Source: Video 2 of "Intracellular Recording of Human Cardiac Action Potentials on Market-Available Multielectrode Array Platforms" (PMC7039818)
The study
The authors culture human cardiomyocytes derived from induced pluripotent stem cells (Cor.4U) on commercial multielectrode arrays. They aim a pulsed near-infrared laser at single electrodes, intending to open transient pores in the membrane of the cell above (optoacoustic poration), and record the electrical signals.

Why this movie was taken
It accompanies the experiments on arrays with nanoporous titanium nitride electrodes, which are usually 30 µm in diameter (10 µm versions were also used; which one is shown is not stated). The cells form a spontaneously contracting monolayer. The view is ordinary light microscopy, with no fluorescent marker reported; it was probably taken from above through the 60X immersion objective also used to focus the laser. Single panel. The laser (1,064 nm, 8 ps pulses, about 1 mW; 20 ms pulse train) is applied at t = 5 s. Frame interval and scale are not stated, and no clock or scale bar is visible in the first and last frames.

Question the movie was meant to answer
Does the laser pulse train affect the beating or appearance of the cardiomyocytes on and around the electrode, and if so, how?

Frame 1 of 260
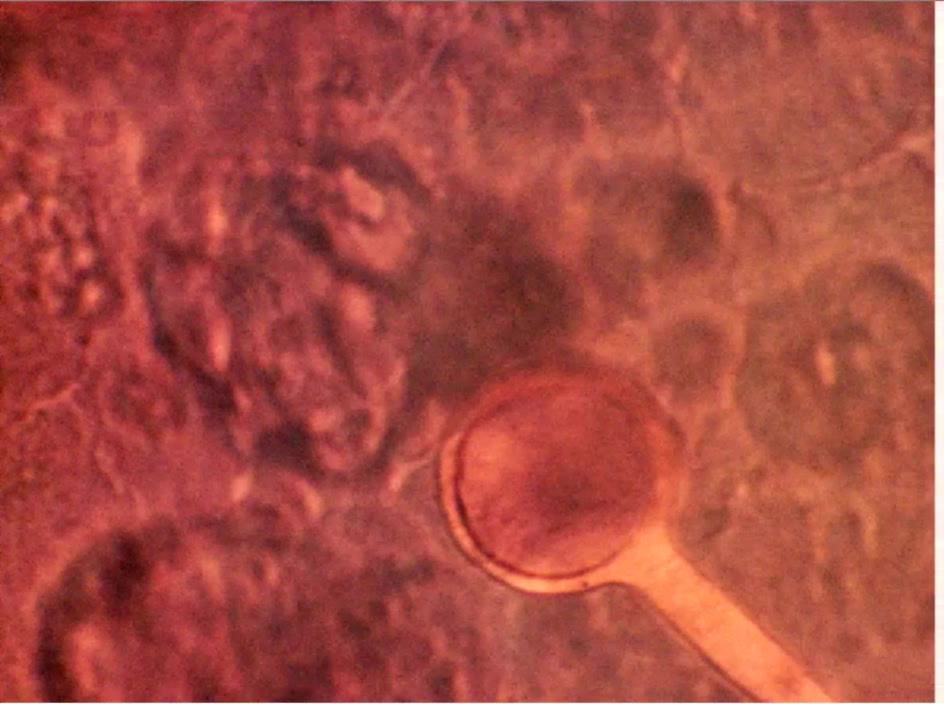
Human iPSC-derived cardiomyocytes have formed a confluent layer over and around a microelectrode, and in such a layer they normally work as one electrical unit. In cells of this type, spontaneous depolarisation opens sodium and L-type calcium channels, the calcium entry triggers further release from the sarcoplasmic reticulum, and myofilaments shorten. Gap junctions pass the action potential on, so neighbours contract almost together.

The experiment will test how tightly that rhythm depends on an intact membrane. Laser pulses absorbed by the porous titanium nitride should briefly open pores in the membrane lying on the electrode. Ions leaking through could depolarise that cell or load it with calcium, perhaps adding a beat or causing sustained contraction; if the pores are few and reseal quickly, beating may continue unchanged.

At this point, before the laser, the tissue looks continuous, with faint cell borders and no obvious gaps or retraction around the electrode. Next to the electrode lies a thick, rough-surfaced mass, probably piled-up or rounded cells, and farther away one region is packed with bright granules, possibly vesicles or lipid. Without a label, only refraction and absorption outline the cells, and the cell on the electrode is hard to distinguish. One still frame cannot show the contraction phase or rate.

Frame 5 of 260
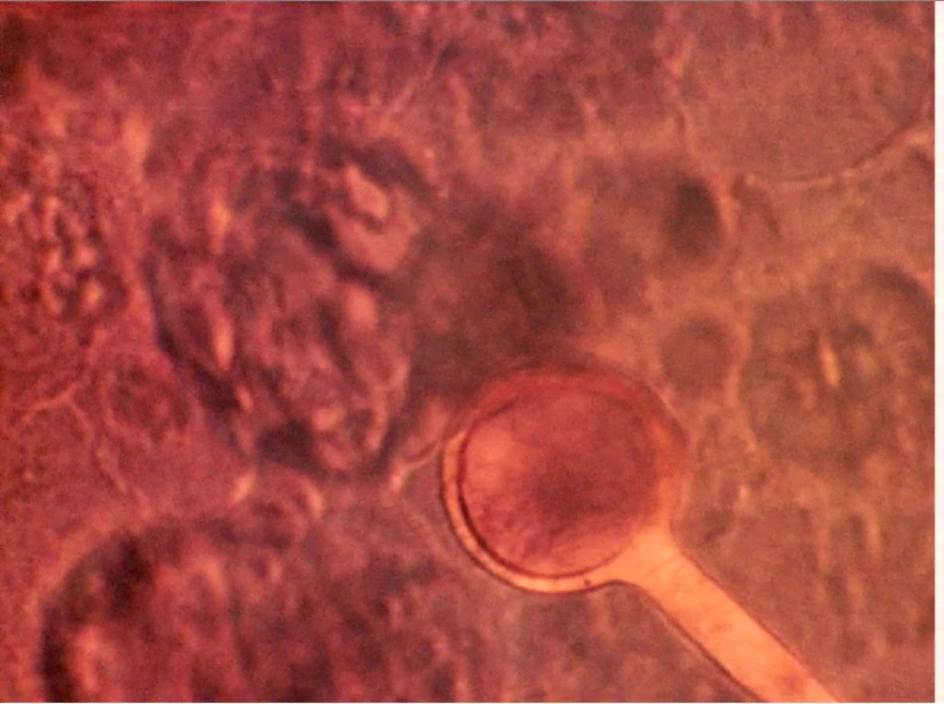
The cardiomyocytes are probably relaxing at the end of a spontaneous beat, because the tissue changes gradually rather than with a sudden tug. Across the electrode, the curved border of a broad cell becomes sharper and the small round cell moves away from the electrode. The large rounded mass on the near side and the tissue over the electrode shift too. As calcium leaves the myofilaments, shortened cells would lengthen and flatten, and junctions between neighbours would let them recoil together.

The whole field, electrode included, also slides slightly during these frames. The cells move relative to the electrode rim, however, so the recoil is not just stage movement. A change in cell height could also sharpen borders, so the phase is still a guess.

The thick mass keeps its internal pattern and its upper lobe shifts only a little relative to the electrode. It may be weakly contractile, or carried by its neighbours. At ordinary video rates this precedes the laser, so the movement is baseline activity. No complete contraction–relaxation cycle is visible yet.

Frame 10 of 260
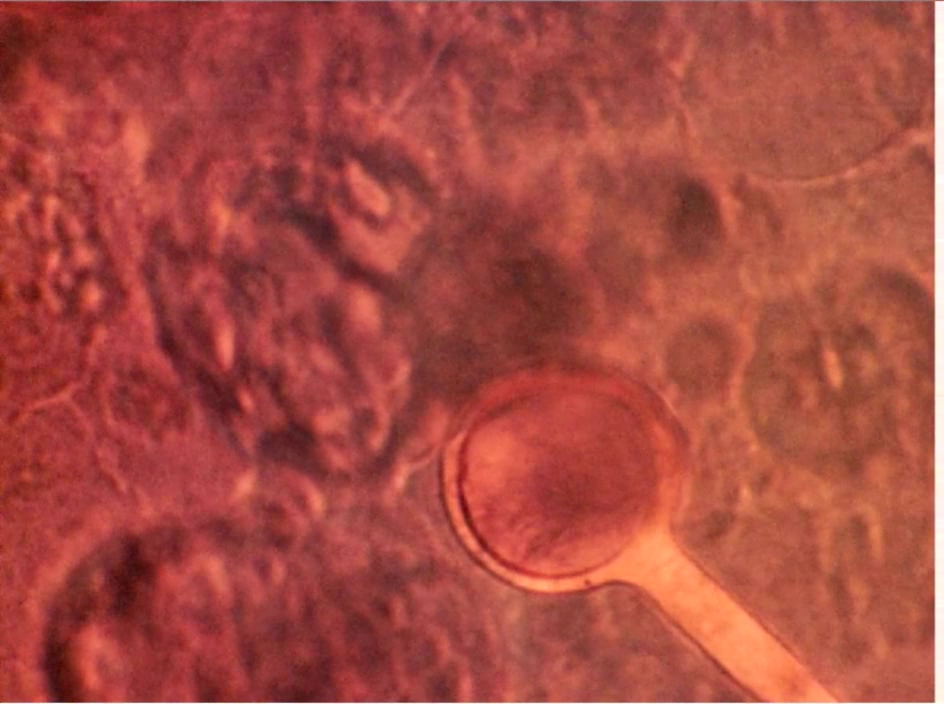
The cardiomyocytes are now close to rest, probably finishing relaxation before the next beat. The broad cell's border is sharp and steady, while the small round cell still creeps a little farther from the electrode. That slow tail fits the last calcium being removed and stretched junctions settling.

The thick mass is also changing gently. The dark cleft beneath its upper lobe lengthens step by step across the interval, and the mass edge nearest the electrode drifts toward it. So the mass is not simply carried along as a rigid body; it deforms internally. Its movement is spread over several frames, which looks more like slow recoil or a passive pull from relaxing neighbours than active shortening of its own, though a weak contraction cannot be excluded.

The electrode's rim and lead have nearly stopped sliding, which argues against stage movement. No tissue-wide contraction has begun yet, and at ordinary video rates this is still baseline.

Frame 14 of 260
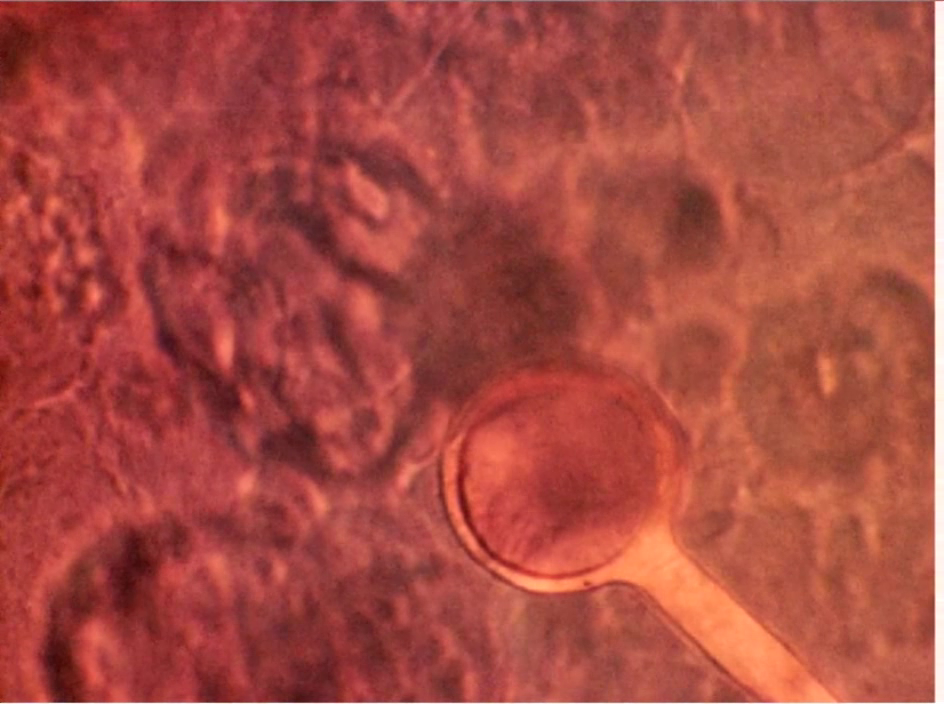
The cardiomyocytes contract together here, in what is probably the rapid shortening phase of a spontaneous beat. Across the electrode, the broad cell's border fades within about two frames, and the small round cell and the bright streak inside its larger neighbour move quickly toward the electrode. On the near side, the large rounded mass moves at the same time. The electrode rim hardly moves, so the tissue is moving rather than the stage.

This speed contrasts with the slow recoil just before it. Calcium released from the sarcoplasmic reticulum engages myofilaments quickly, whereas its removal takes longer, so the abrupt step is better explained as shortening. The simultaneous change on both sides fits cells joined by gap junctions, with some pulling through mechanical junctions as well.

The thick mass joins in: its cleft lengthens further and its edge is drawn toward the electrode. It could be contracting or merely pulled. At ordinary video rates this is still pre-laser baseline.

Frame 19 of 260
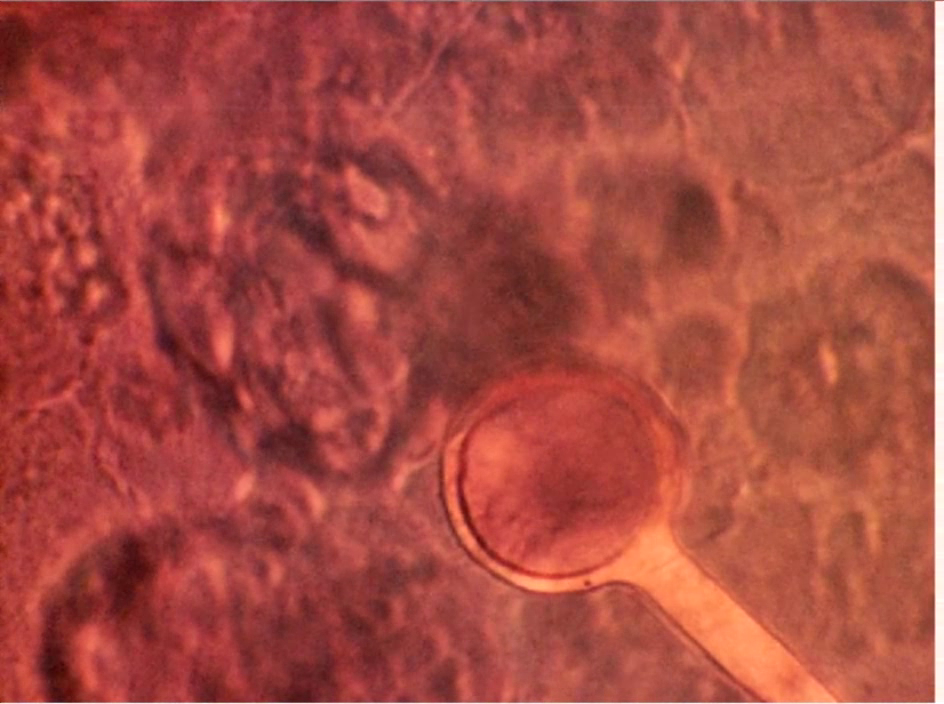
The cardiomyocytes on both sides of the electrode pass peak shortening and begin to relax. They are most contracted around frames 15–16, then let go progressively over the next few frames. Across the electrode, the small round cell and its neighbour's streak start back from the electrode and the broad cell's border begins to return. On the near side, the large rounded mass reverses its movement over the same frames, and fine cell borders beside it become clearer. In the thick mass, the cleft shortens again and the bright fold softens a little.

The electrode stays nearly in place, so a stage shift is unlikely. The near-simultaneous change fits cells coupled electrically through gap junctions, although passive pulling between neighbours could also contribute.

The return is slower than the shortening that preceded it, as expected when calcium must be pumped back into the sarcoplasmic reticulum. That supports reading the blurred-border state as contraction, although only one full cycle has been seen. At ordinary video rates, this remains pre-laser baseline.

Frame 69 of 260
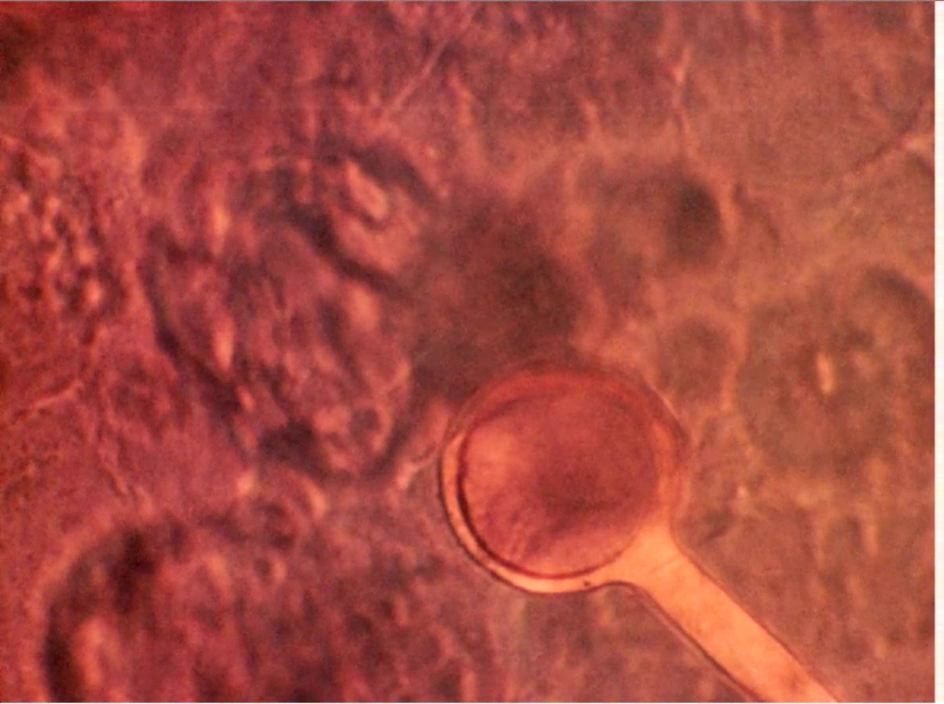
The cardiomyocytes are still beating as a reversible, repeating cycle, with no lasting change in the tissue. New beats begin near frames 30, 48 and 66, about 18 frames apart, and the cells are now near the peak of the third. The cleft in the thick mass shortens and blurs during each relaxation, then lengthens again around the next contraction; it is in its long form now.

The change involves cells on both sides of the electrode. The granules beyond the mass are less distinct, and across the electrode the broad cell's border has faded and the dark rounded body has shifted, while the electrode stays in place. That fits one gap-junction-coupled rhythm whose shortening pulls cells through focus, although passive tugging could move weaker cells. Each cycle has a fast and a slow side, and the fast side probably marks shortening.

At 25–30 frames per second the rate would be about 80–100 beats per minute and this would still precede the laser, giving a baseline for later comparison.

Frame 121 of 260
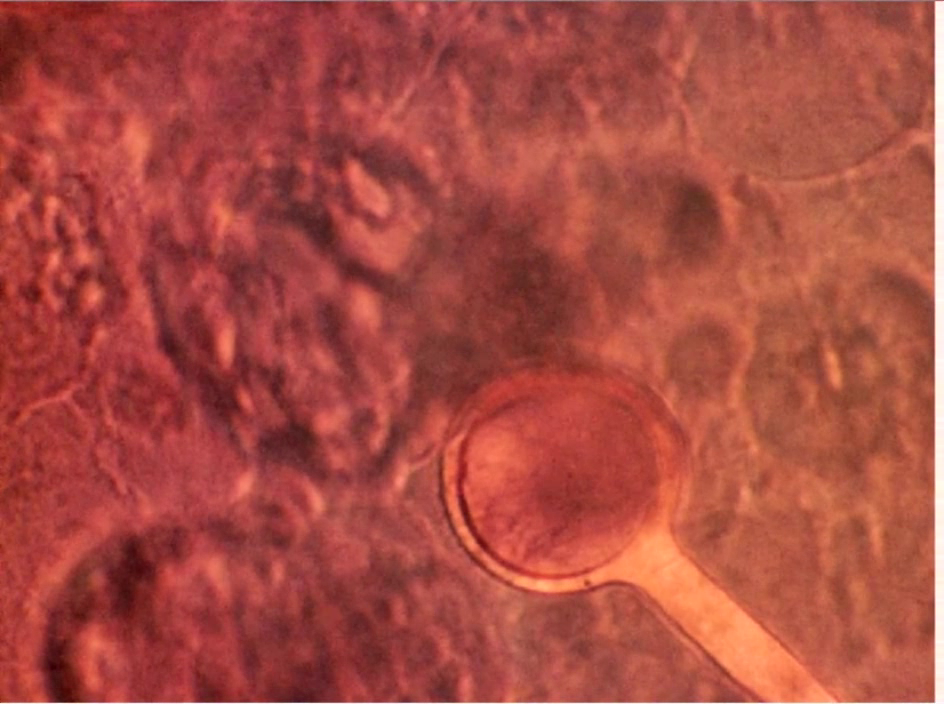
The cardiomyocytes keep beating at the same pace, with one full cycle again taking about 18 frames, so pacemaking, calcium cycling and cell coupling seem stable. They are now in the opposite phase to frame 69. Across the electrode, the broad cell's border is sharp again, and the small round cell and its neighbour's bright streak lie farther from the electrode. The granules and fine borders beyond the thick mass are also clearer, while the electrode stays nearly fixed.

Within this cycle, the sharp border is lost quickly and seems to return more gradually. In cardiac muscle, shortening is usually faster than relaxation, so the blurred, long-cleft state is probably contraction and the present one relaxation; the small movement and passive tugging keep this tentative.

No bleb, gap or sustained contraction appears near the electrode. At 25–30 frames per second, the laser would come around frames 125–150, so this would be the last baseline; a slower rate would place it after the pulse.

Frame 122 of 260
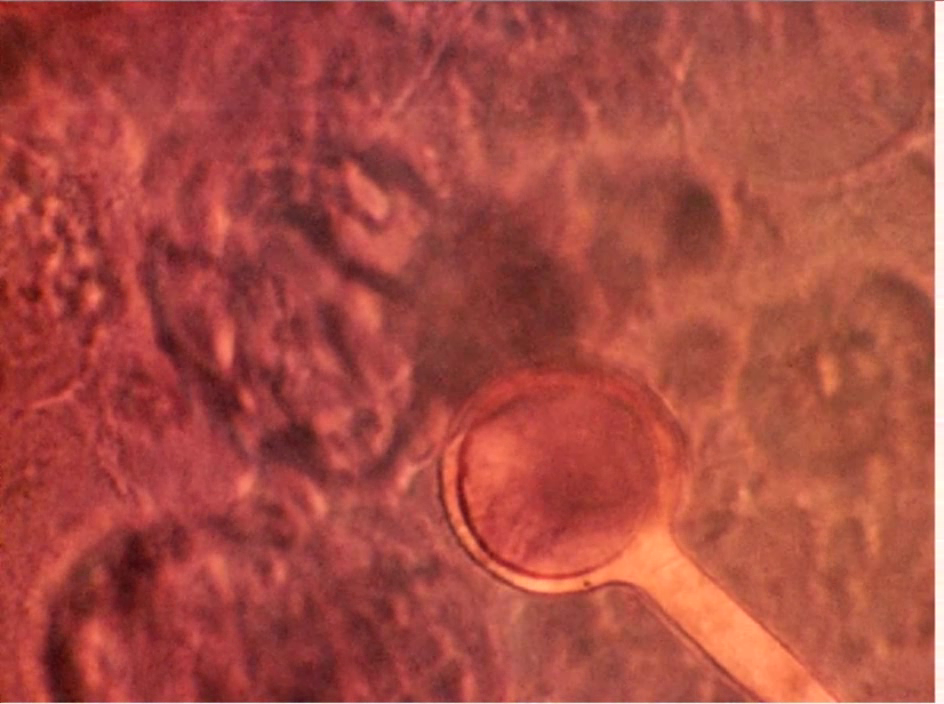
The cardiomyocytes have started another beat, and this step is probably the rapid onset of shortening. Between two successive frames, the broad cell's border across the electrode blurs, while the small round cell and its neighbour's streak shift toward the electrode. In the thick mass, the lobe moves and the edge facing away from the electrode is better defined. Fine cell borders beyond it fade, but the electrode barely moves.

Earlier beats took about three or four frames to shorten, so this unusually large step probably reflects an unevenly recorded frame rather than a faster contraction. Either way, shortening is much quicker than relaxation, as expected when calcium binding engages the myofilaments. An action potential in similar monolayers crosses a field this small within milliseconds, so coupled cells would appear simultaneous here; passive pulling could still move some of them.

Three 18-frame cycles after frame 69 would bring this phase back about now, so the beat looks spontaneous. At 25 frames per second the laser is due about three frames later, though uncertain timing leaves a triggered beat possible. The membrane over the electrode shows no bleb or gap.

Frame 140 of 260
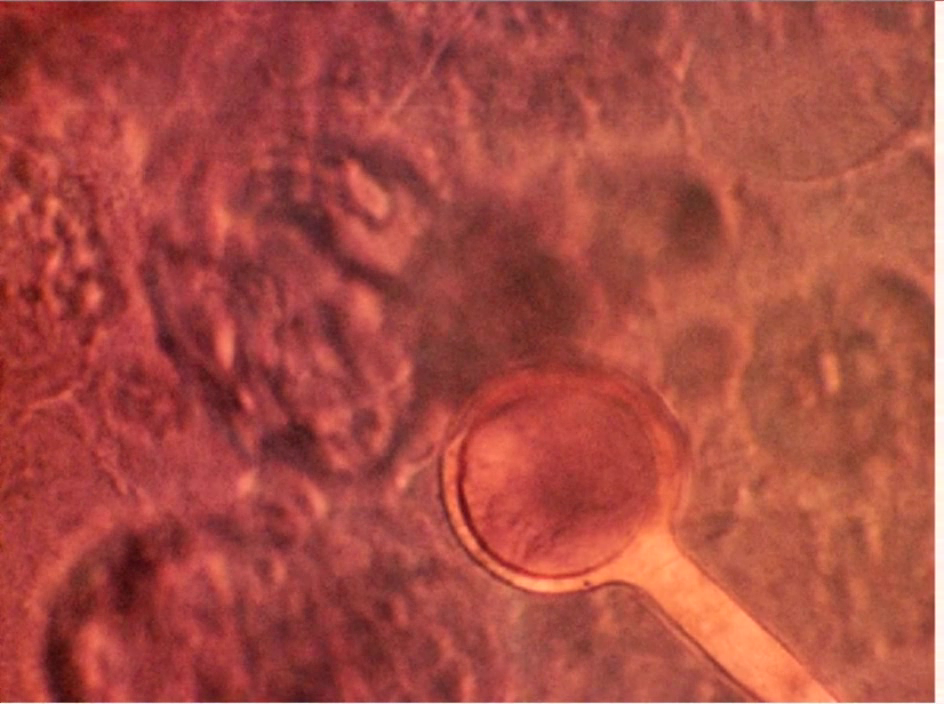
The cardiomyocytes complete the beat that began at frame 122 and are already starting the next one. They are most shortened around frames 125–127, lengthen again over the following eight or so frames, and rest at about frames 136–138. Calcium return to the sarcoplasmic reticulum would normally release the myofilaments, letting stretched cells and junctions recoil. By now the broad cell's border across the electrode is softening again and its neighbour's bright streak has begun to move toward the electrode, so the cells are about halfway into a new shortening.

This beat begins about 18 frames after the last, so the pacemaker rhythm is unchanged. The thick mass keeps its cleft and folds with only small changes.

No laser flash has appeared over the electrode, although at 25 frames per second it would have been due near frame 125. Playback is therefore probably faster, and this is still baseline. No bleb, gap or sustained contraction appears on or beside the electrode.

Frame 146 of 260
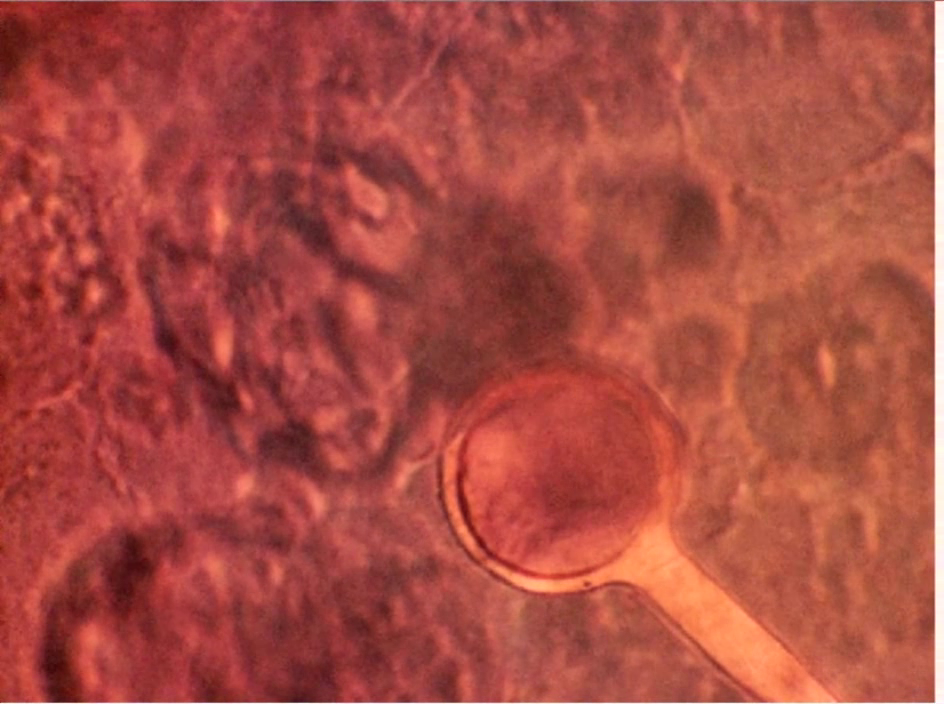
The cardiomyocytes have reached full shortening in the beat that was starting at frame 140 and are still contracted, so excitation–contraction coupling is intact. Shortening takes about four frames in all and peaks near frame 144. Across the electrode, the small round cell and its neighbour's bright streak shift toward the electrode and the broad cell's border fades. The granules beyond the thick mass also soften, while the electrode rim stays fixed. Tissue lying over the electrode moves as well, and it lags the cells across from it slightly, so it is either contracting a little later or being pulled.

The shortened state holds for several frames, as expected if calcium keeps crossbridges engaged before reuptake. The beat began on schedule, about 18 frames after the one at frame 122, so pacing has not slowed.

No flash has appeared over the electrode. If the pulse falls at 5 s, playback must be nearer 30 frames per second than 25, and this is still baseline.

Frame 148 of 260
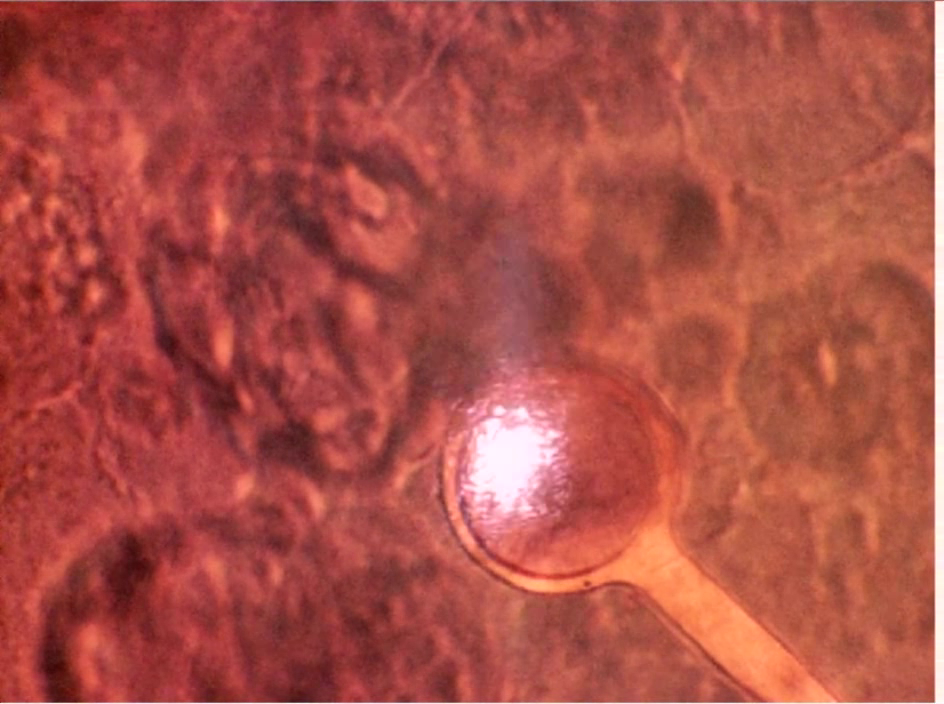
The laser pulse train reaches the electrode here, just as the cardiomyocytes begin to relax from a spontaneous beat. The flash lies on the electrode half nearer the thick mass. Since it marks t = 5 s, the movie runs at about 30 frames per second and beats just under 100 times per minute, and every beat so far was spontaneous baseline.

The pulse falls nearly 0.3 s after the beat began. The round cell and its neighbour's streak have just started back from the electrode, although most of the shortening remains. Cells at this stage may still be partly depolarised or refractory, so a membrane leak might not trigger an immediate extra beat.

In related work on nanoporous metal electrodes, picosecond-pulsed lasers at about 1 mW porated cells without stimulating them; evoking beats needed more power [PMC8564419]. Too weak a stimulus is therefore another possible reason if no beat follows.

The surrounding cells show no jolt or retraction. Glare hides the targeted membrane, so poration or damage there cannot yet be judged.

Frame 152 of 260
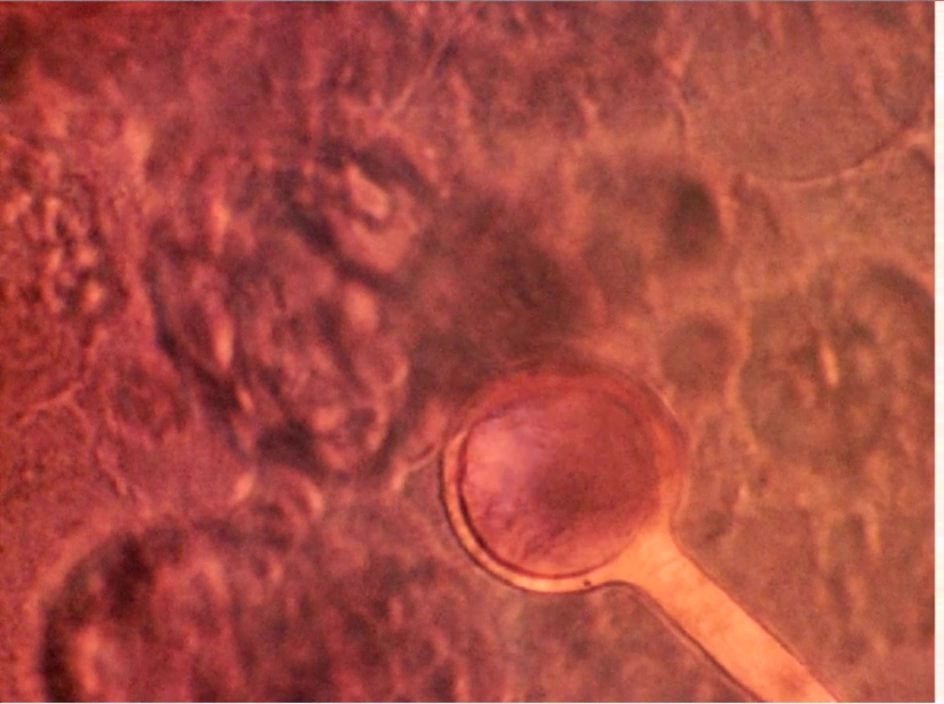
The cardiomyocytes around the electrode relax in the first tenth of a second or so after the pulse train, so the pulse has neither locked them in contraction nor triggered an obvious extra beat so far. Across the electrode, the broad cell's border sharpens again, and the small round cell and its neighbour's bright streak move back away from the electrode. The granules beyond the thick mass also become clearer. Calcium reuptake is probably ending the beat that began before the pulse, with the crossbridges letting go in the usual way.

The flash fades smoothly over these frames instead of ending at once, although the train lasts only 20 ms. It is probably camera lag rather than a membrane response.

The thick mass keeps its folds, and no bleb or retraction shows at the electrode edge. A faint pale patch still covers the target, so a leak or local calcium rise in that cell remains possible. The timing of the next beat will test whether pacing is affected.

